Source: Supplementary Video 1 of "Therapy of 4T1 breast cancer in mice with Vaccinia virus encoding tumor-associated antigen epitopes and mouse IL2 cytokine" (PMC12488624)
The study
The authors build oncolytic vaccinia viruses carrying mouse IL2, with or without tumour-antigen epitopes (SPARC and gp70 peptides), inject them into BALB/c mice bearing 4T1 mammary tumours, and test tumours and T cells.

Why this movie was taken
It belongs to a co-culture assay. CD8+ T cells purified from spleens of treated mice and pre-activated were added to 4T1-turbo cells, a mouse mammary carcinoma line expressing the red fluorescent protein turboFP635, in medium with peptide mixture and anti-CD28 antibody (about 1,000 tumour cells and 4,000-5,000 T cells per well). Red marks tumour cells; T cells carry no fluorescent label. Single panel, IncuCyte S3, red over grey transmitted-light image. The mouse group (PBS, control virus C1-opt1, IL2 virus, or epitopes-plus-IL2 virus) is not labelled. The clock runs from 0 to 4 d 2 h, apparently about 2 h per frame (methods say 4 h). Field 1.75 x 1.29 mm; scale bar 500 µm.

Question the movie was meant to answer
What happens to the tumour cells over time when cultured with these CD8+ T cells?

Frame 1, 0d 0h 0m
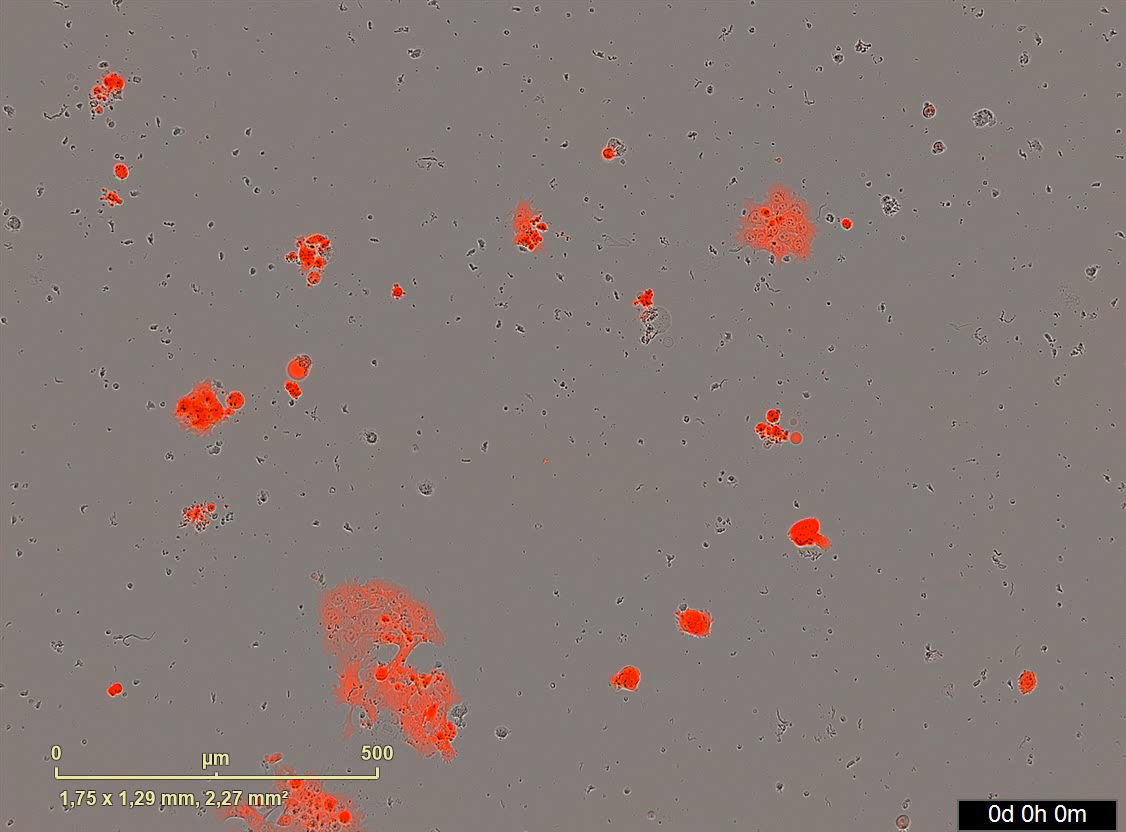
This is a contest between 4T1 mammary carcinoma cells, which adhere, spread and divide into epithelial islands, and CD8+ T cells that may kill them. From other work, a CD8+ T cell whose receptor recognises peptide on the tumour cell's MHC class I forms a synapse and delivers perforin and granzymes, or engages Fas; its IFN-γ can also slow tumour growth and raise MHC I. Peptides and anti-CD28 should support T-cell activation here. TurboFP635 fills the tumour cytoplasm, so it reports living cell mass and should leak away when membranes rupture, although dying cells can stay bright for a while.

The tumour population is sparse and mixed at time zero. Some cells form flat, cohesive islands with visible nuclei and ruffled, spreading margins, the largest over 200 µm long, so they were attached before imaging began. Others are compact, intensely fluorescent balls, or knobbly, fragmented clusters that look stressed or already dying; thicker, rounded cells also concentrate the signal. Small unlabelled bodies lie scattered between and on the islands. Many are probably T cells, but debris looks similar, and granular unlabelled clumps could be T-cell aggregates or dead tumour cells. A single frame cannot show whether T cells caused the damage.

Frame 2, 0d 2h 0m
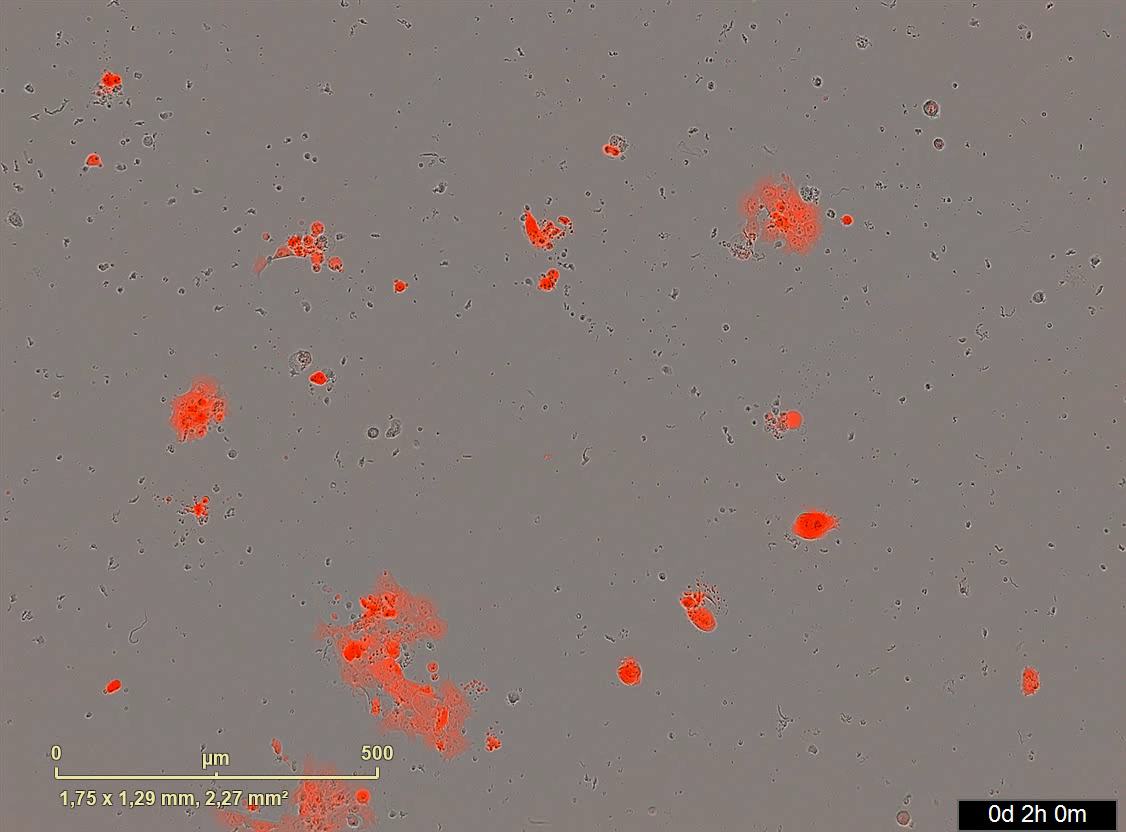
Tumour cells are dying within established islands as well as among the loose, rounded cells. The largest island has lost the smooth, continuous margin of its upper lobe. Some of its flat cells have probably retracted into the compact, intensely fluorescent bodies now there, while weakly fluorescent fragments lie beside the breach and around the lower end. Rounding, blebbing and break-up suggest apoptosis, and two hours is fast enough for perforin and granzymes.

Membranes are failing too: the swollen, haloed cell above this island appears to have become an unlabelled granular ghost, as expected when turboFP635 leaks out. The island in the upper part of the field now carries similar unlabelled clumps at two edges, probably cell remnants, though T-cell clusters are possible.

Other island cells stay flat and attached with clear nuclei, so the loss is patchy. Small unlabelled bodies near the damaged cells fit T-cell attack, but no synapse is resolved, and pre-existing stress could contribute.

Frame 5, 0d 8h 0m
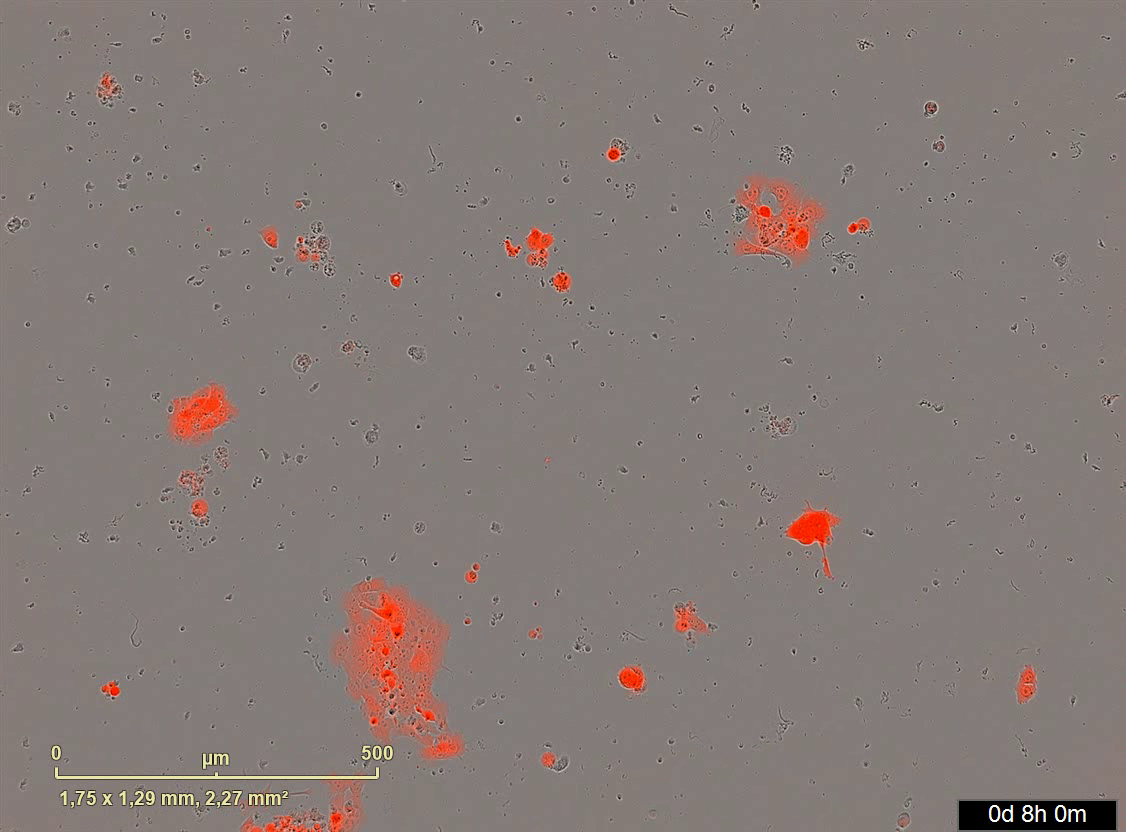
The tumour population is splitting: loose cells are dying while the larger groups rearrange and repair themselves. The biggest island nearly tore in two by 4 h, its lower cells stretched around a gap with smooth, concave edges, as expected of adherent cells under actomyosin tension. They then crept back together, and by 8 h the island is one flat sheet with clear nuclei. The upper-lobe breach has also closed, so I read too much death into it earlier; much was probably retraction and respreading, though compact bright bodies remain on the sheet.

Loose cells fare worse. The round cell beside the granular clump right of centre lost its turboFP635 by 4 h, and several loose clusters have faded to granular remnants, consistent with membrane rupture. The smaller left-hand island shed fragmenting cells from its lower edge, yet its core persists.

Death is selective, however. A tight group right of centre spread and extended a long process. Near the right edge, a compact body has opened by 4 h into two flat cells with separate nuclei and a clear border; a recent division or spreading of an attached pair would both fit. Whether T cells or poor attachment chose the victims remains unresolved.

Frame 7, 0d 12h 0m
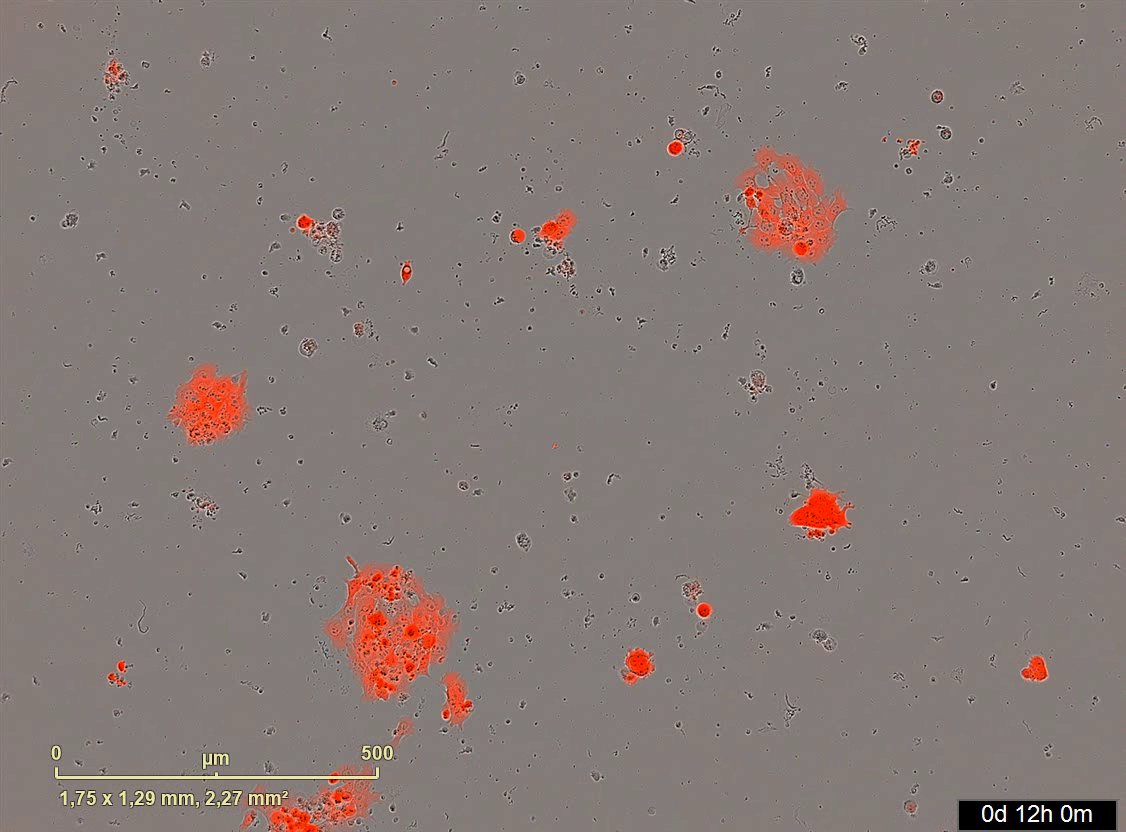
The larger tumour islands are keeping their hold on the substrate and spreading, so the total labelled area is about 6% above its starting value, while losses continue mostly at island edges and among loose cells. The biggest island's repair was only partial: its lower tail narrowed to a stretched strand by 10 h and broke away by 12 h. The main sheet rounded up, probably as tension was released, but the separated piece still holds turboFP635, so detachment is not death. More small bodies and compact bright cells now stud this sheet; these could be T cells, debris or dying neighbours.

The upper island carried rounded cells at its margin at 10 h, then flattened into a broader sheet. Mitotic rounding or brief retraction would both fit. The left-hand island also broadened, although the round cell below it lost its fluorescence by 10 h, consistent with rupture.

The pair near the right edge rounded into several bright lobes. Its total turboFP635 rose by about 30% between 8 and 12 h, so mitotic rounding is likelier than leaky, dying blebs. The group with the long process retracted it but stayed spread. Killing by T cells is still unproven.

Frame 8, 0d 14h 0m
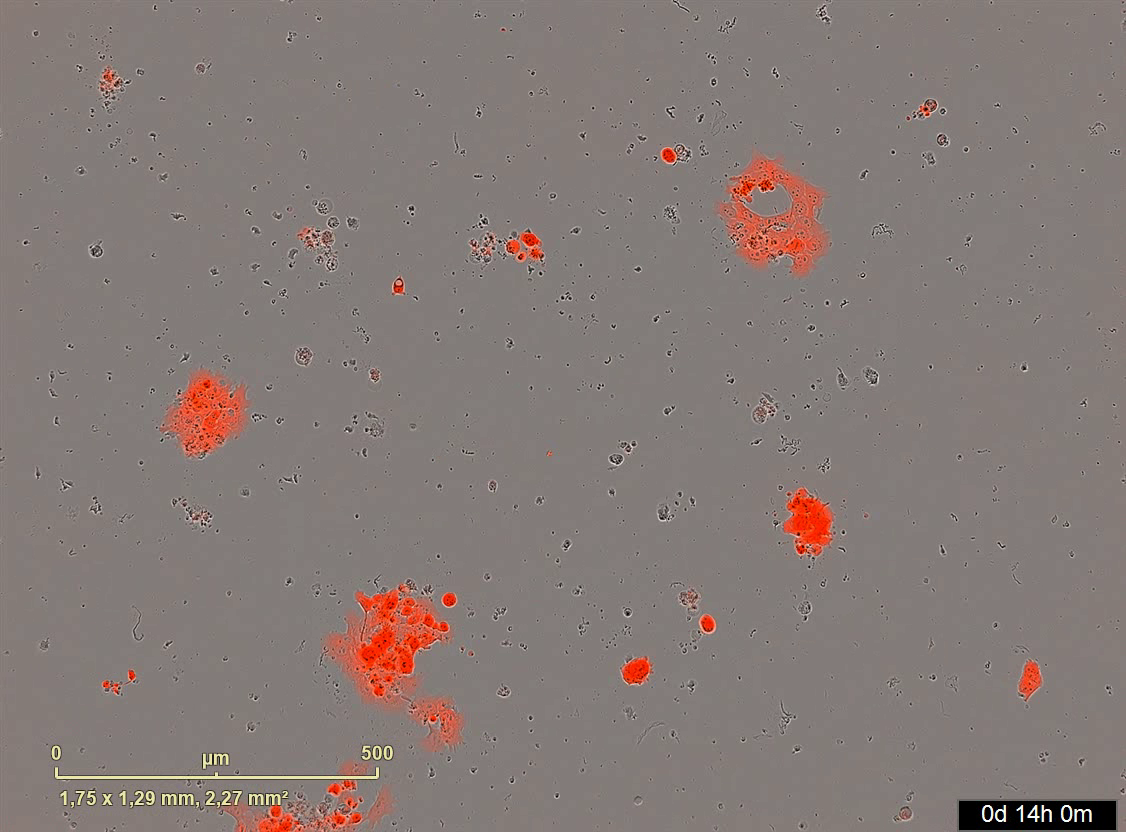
Tumour islands are now losing cohesion from within as well as at their edges. In the upper island, a small gap has opened into a smooth-edged hole beside clumped, granular, intensely fluorescent cells. These were probably dying or retracting there, and neighbours under actomyosin tension pulled the opening wider. The surrounding cells stay flat with clear nuclei, so the damage is local. The biggest island has contracted on its right side into crowded compact bodies, with a round cell now lying free nearby, while its left side stays spread.

Small groups are also failing: the flat cells in the upper-central cluster rounded into separate balls, and the bright cell in the clump to their left lost most of its turboFP635, consistent with rupture.

Retraction is still reversible. The broken-off tail has respread and touches its parent island. Near the right edge, the lobes have flattened into one small colony with about four nuclei where two were visible at 8 h, so tumour cells are dividing in this culture. Small bodies dot both islands and one touches this colony's margin, but no T-cell attack is resolved.

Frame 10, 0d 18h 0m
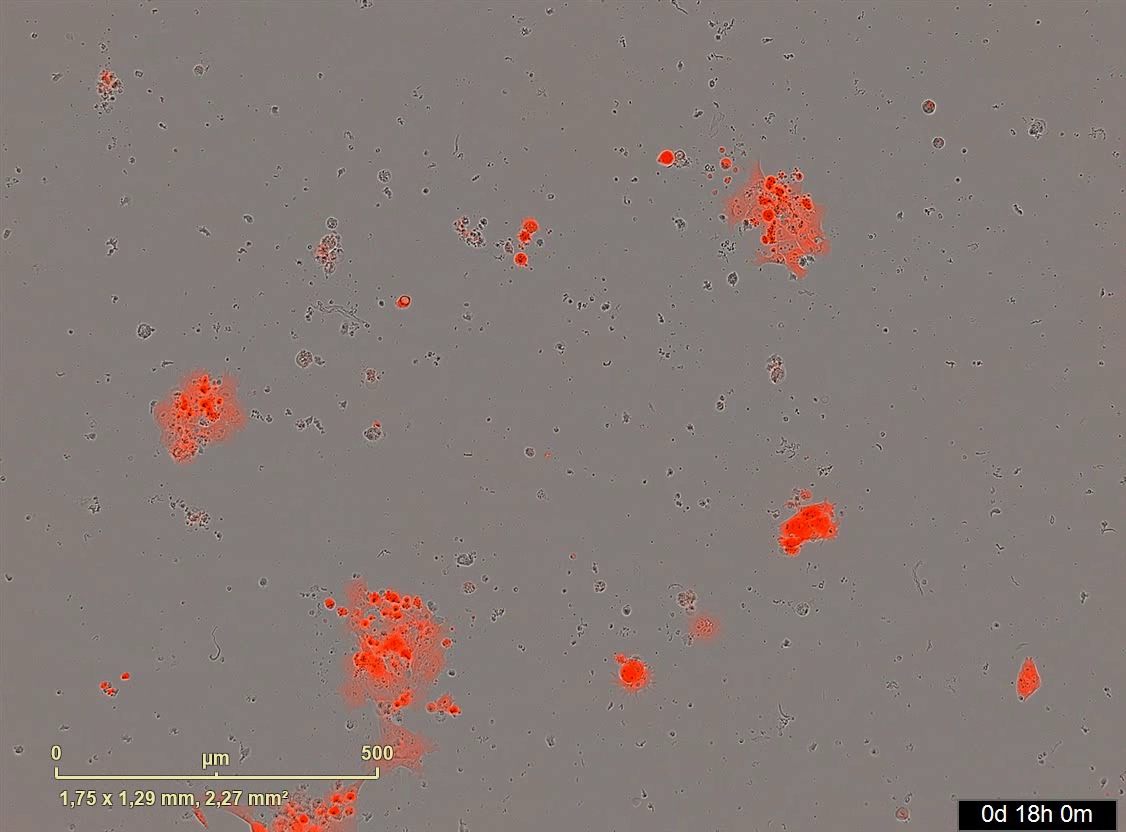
The tumour islands can close gaps but are accumulating rounded, fragmenting cells, so loss and repair are roughly in balance: total labelled area still matches its value at time zero. In the upper island, neighbours had moved in over the hole by 16 h, so that opening was reversible retraction more than lasting loss. By 18 h, however, compact, intensely fluorescent bodies run through this smaller, ragged sheet and some lie free beside it, which fits apoptotic rounding and shedding.

The biggest island followed the same course: its contracted right side had respread by 16 h, then rounded cells and fragments gathered along its upper margin. Its tail stretched into spindles and reflattened lower down, leaving a blebbed cluster behind. The left-hand island also gained granular bright bodies.

Single cells still diverge. The oval cell right of centre is now thin and spread and appears to contain two nuclei, so its weaker turboFP635 reflects flattening, perhaps just after division. Small unlabelled bodies cluster beside the biggest island's dying margin, consistent with T-cell attack or debris; no contact-then-death sequence is resolved.

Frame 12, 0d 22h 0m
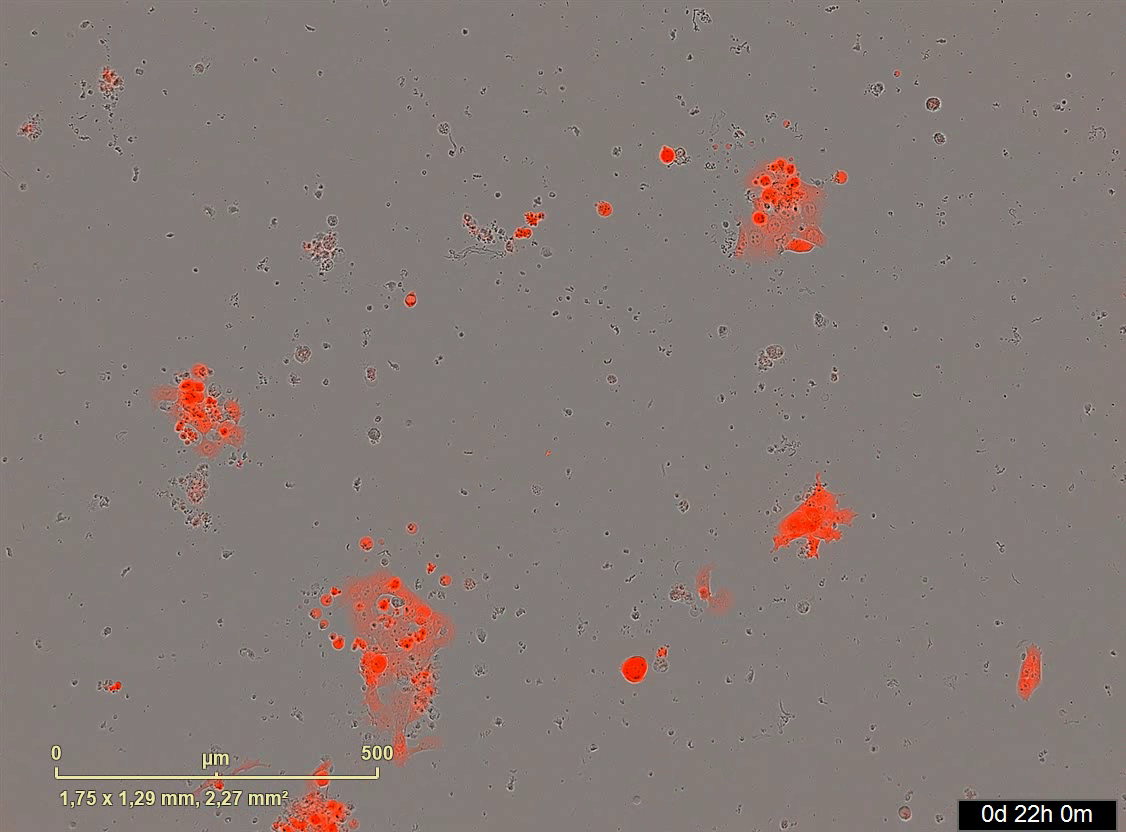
The islands are shedding rounded cells while their surviving members respread, so loss and repair run side by side. In the biggest island, flat cells extended along the right side by 20 h and rejoined the tail. By 22 h, several compact, intensely fluorescent cells lie free around its upper and left margins, leaving a flatter upper sheet. This fits extrusion or detachment of dying cells, but those still holding turboFP635 are not proven dead. Its lower part thinned around a gap, with granular fragments along one side.

The left-hand island spread into points at 20 h, then contracted into crowded balls. The fragments it released below had nearly lost turboFP635, consistent with membrane failure. In the upper-central cluster, balls broke into lobed clumps, probably apoptosis.

Survivors remain active: the compact group right of centre pushed out many protrusions, and the upper island regained flat cells with clear nuclei below its rounded ones. No T-cell contact is resolved.

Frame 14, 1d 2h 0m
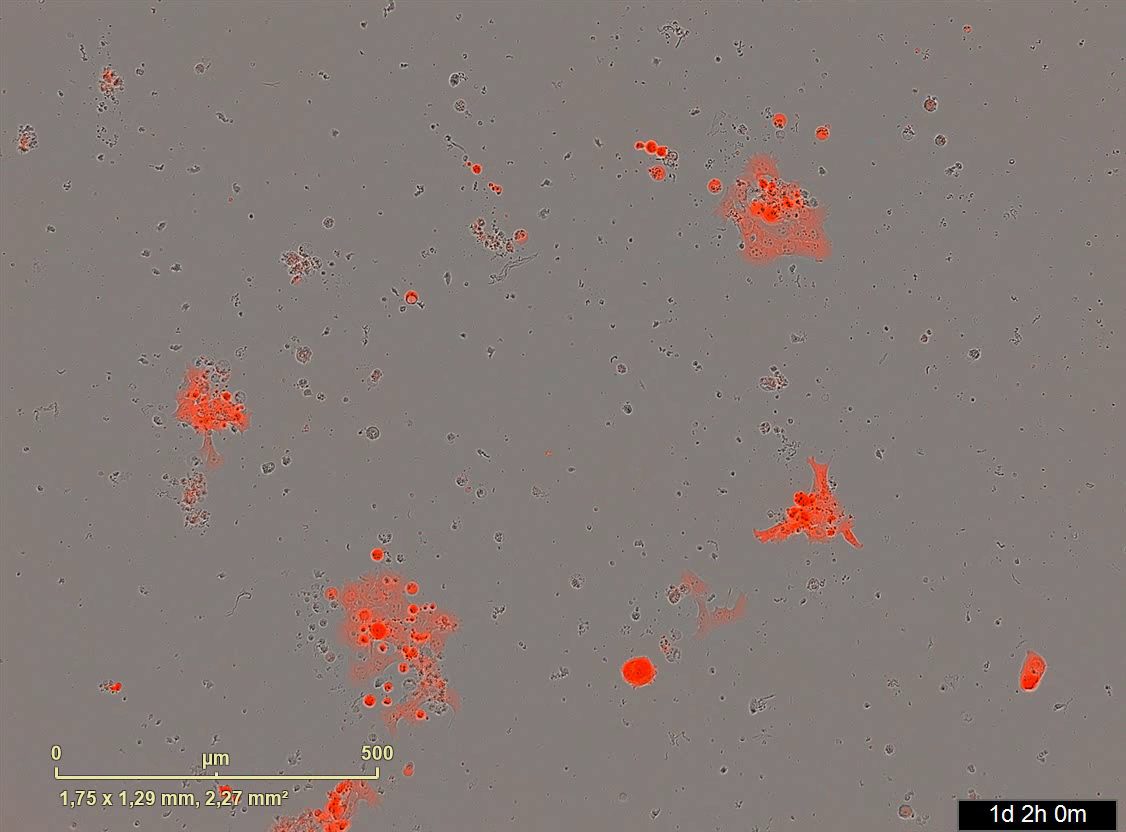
Cells shed by the islands are now probably dying: many compact bodies along the biggest island's left margin held turboFP635 at 22 h, but by 1 d 2 h mostly unlabelled, granular bodies lie there. Leakage through failing membranes fits best, although some cells may have drifted away and T cells could be among the unlabelled bodies. Beside the large compact cluster near the centre, a small companion also lost its label. Near the upper island, a round bright cell became lobed, then three beads, which would fit blebbing or apoptotic fragmentation.

The survivors keep moving and probably dividing. The upper island's flat cells spread around a heap of rounded ones, while the left-hand island flattened and sent a process toward the remnants below. The group right of centre pulled into three arms around rounded cells. To its lower left, the thin spread cell has given way to about three thin cells linked by fine strands, which fits division, though neighbours could have joined. In the biggest island, gaps opened through the lower part, leaving round cells among thin strands. T cells could drive this attrition, but no killing contact is resolved.

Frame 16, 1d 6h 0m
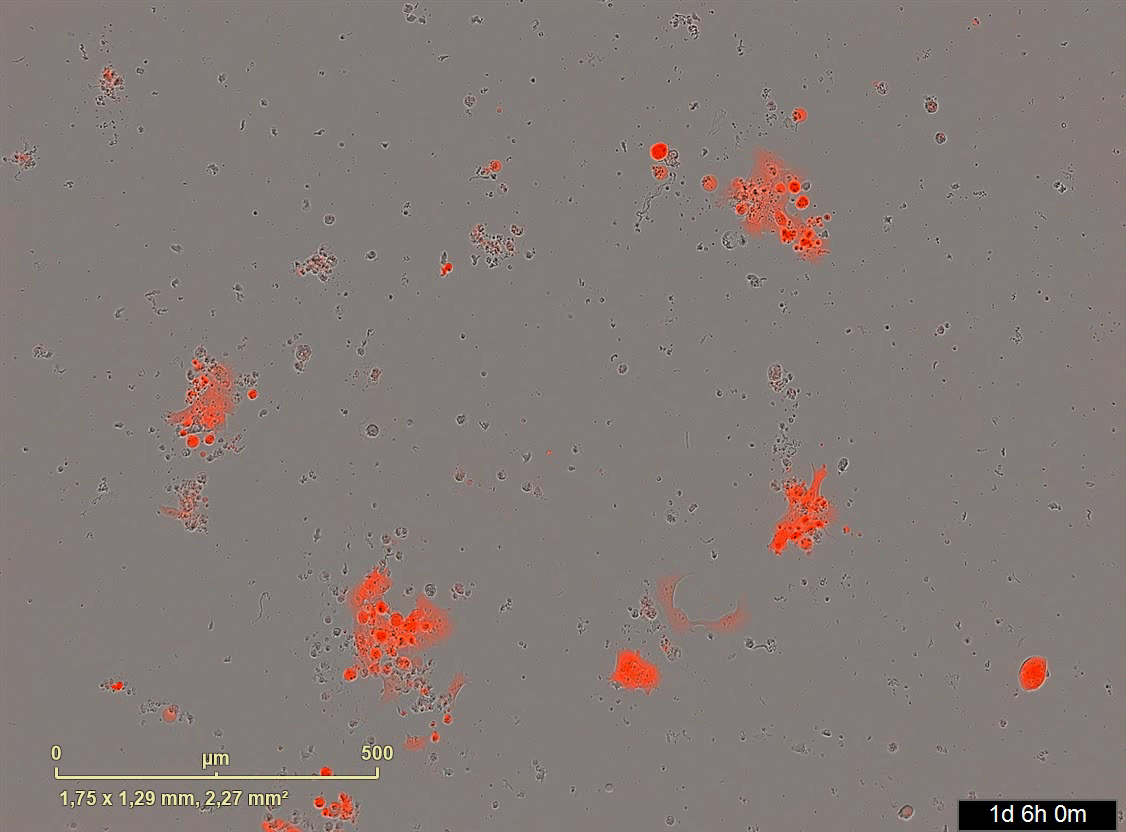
The tumour islands are shrinking as flat cells round up and membranes fail faster than neighbours can refill the gaps; the biggest lost about a quarter of its labelled area in these 4 h. A smooth-edged hole opened in its upper sheet by 1 d 4 h and became an open notch by 1 d 6 h. Its lower strands largely gave way to unlabelled granular remnants, consistent with turboFP635 leakage, although some cells may have moved or drifted off. Left of its tail, a bright pair became one pale body amid granules, probably another rupture.

The upper island exchanged much of its flat sheet for crowded round cells. The left-hand island's process became a separate thin cell lying against the remnants below, and round cells gathered at the island's lower edge.

Some groups remain vigorous: the compact cluster near the centre opened into a flat, ruffled colony with several nuclei, so its roundness was tight packing. The three beads near the upper island gave way to one bright round cell, so apoptosis there is doubtful, unless another cell drifted in. Small bodies crowd the dying margins, but T-cell killing remains inferred.

